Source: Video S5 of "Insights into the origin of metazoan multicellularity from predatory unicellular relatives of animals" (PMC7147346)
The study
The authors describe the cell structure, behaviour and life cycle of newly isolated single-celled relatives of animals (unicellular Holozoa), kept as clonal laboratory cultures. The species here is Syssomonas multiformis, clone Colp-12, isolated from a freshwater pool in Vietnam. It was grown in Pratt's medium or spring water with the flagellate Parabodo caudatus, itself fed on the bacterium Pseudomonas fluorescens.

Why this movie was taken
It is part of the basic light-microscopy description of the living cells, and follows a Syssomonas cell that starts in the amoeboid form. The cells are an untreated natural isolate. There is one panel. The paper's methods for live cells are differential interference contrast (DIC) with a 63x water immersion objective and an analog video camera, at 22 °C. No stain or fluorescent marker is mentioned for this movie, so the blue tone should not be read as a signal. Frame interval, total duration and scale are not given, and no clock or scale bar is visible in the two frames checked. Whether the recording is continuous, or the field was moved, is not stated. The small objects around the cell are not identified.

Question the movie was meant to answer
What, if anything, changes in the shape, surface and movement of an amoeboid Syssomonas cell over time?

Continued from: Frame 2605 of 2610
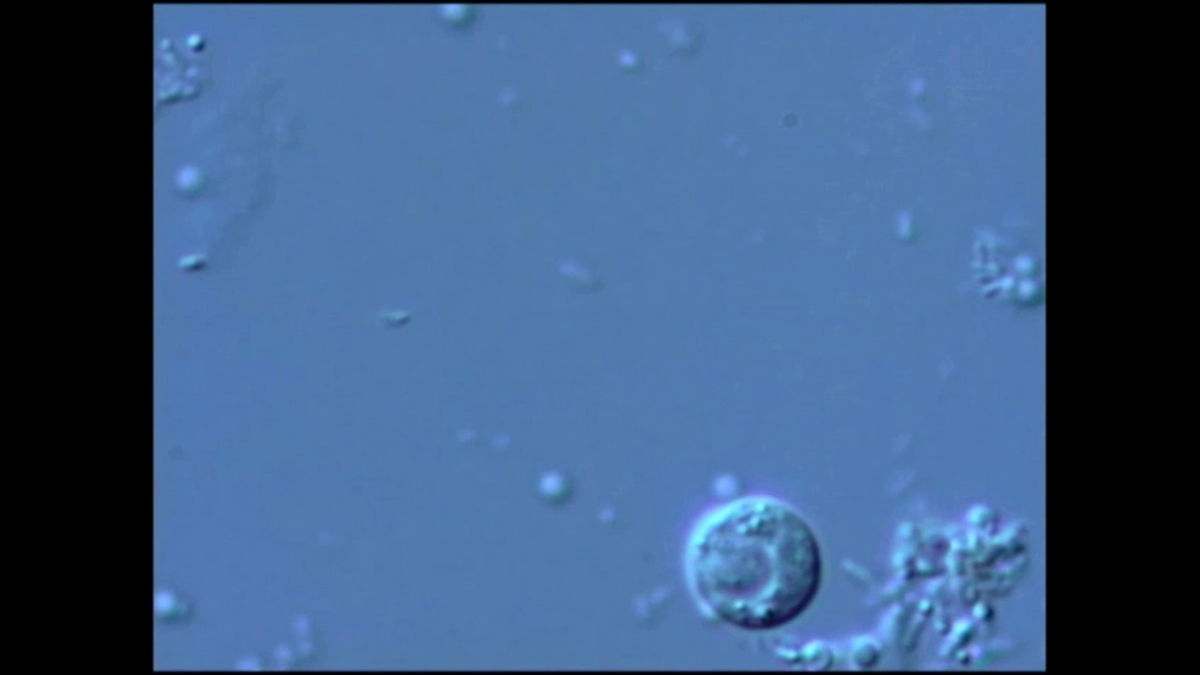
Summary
This Syssomonas cell gave up a spread, amoeboid shape and became a rounded body held by a residual adhesion. A companion movie shows the same field and what appears to be this cell losing a flagellum first. At frame 1 a clear, probably actin-rich rim lay opposite packed granular cytoplasm, and the cell measured about 15 by 18 µm. Over frames 1–331 the outline smoothed. The granular end then held until about 400 and withdrew 3 to 4 µm, mostly by 560, leaving fine threads that resemble retraction fibres; by 991–1333 the cell was nearly round. Cortical actomyosin tension and weakening adhesion probably drove this, but neither was measured.

The recording then broke, between frames 1333 and 1339. Afterwards a thin, organelle-poor sheet held the displaced body beside the same attached spheres. The body swung back and forth over it across about 10 µm (1339 to about 2180), and the sheet narrowed into a wedge by 2305 and thinned through 2545. Focusing up near 2431 showed a nearly spherical body raised above the glass.

After a cut or field move between 2545 and 2549, a rounded cell of uncertain identity appeared at another site and stayed still through 2605. No frame interval is given, so rates are unknown.

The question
The movie answers partly. Shape changes clearly: the angular, spread cell of frame 1 is almost round by 1333 and nearly spherical at 2431. At the surface, the clear rim evens out, and threads (661) and a shrinking sheet (1339–2545) mark lingering adhesion. Movement is mostly retraction, then swinging on the tether: toward the spheres from about 1411 to 1535, then away until about 2180. I saw no sustained crawling and no definite flagellum on the cell.

The endpoint is unresolved. The break at 1333–1339 hides how the body moved and the sheet formed, and the cell at 2551–2605 may be another individual. In other work Syssomonas amoebae encyst by retracting filopodia and rounding up [PMC8061703], which is the sequence seen here as far as rounding. No distinct cyst wall is visible, so encystment is not shown; a thin wall pressed against the cell could escape notice.

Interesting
1. The cell rounds up without fully letting go: its sheet persists from 1339 to 2545 while the body swings. Release of adhesion may lag behind cortical contraction. I am confident of the persistence, not the cause. Uninterrupted imaging with an actin label, plus myosin or actin inhibitors, would test it.

2. Rounded cells contain a large, coarse inclusion, bordered by a cleft at 2443 and, in the last cell, shown to be globular near 2587. It may be a food vacuole, linking rounding to digestion of prey. Confidence is moderate for a vacuole, low for the link. Labelled Parabodo, a DNA stain and an acidity dye would separate vacuole from nucleus; fed and starved cells could be compared for rounding.

3. A neighbouring flagellate, apparently anchored by a tail, repeatedly throws its flagellum outward and folds it back (near 1391–1401, 1501–1511, 2351–2376 and 2486–2501). This could be feeding or anchored steering. Its flagellum, about 7 µm long, is far shorter than the roughly 30 µm one on Syssomonas in the companion movie, so it is probably Parabodo. High-speed imaging and tubulin staining would count flagella and identify the tail.

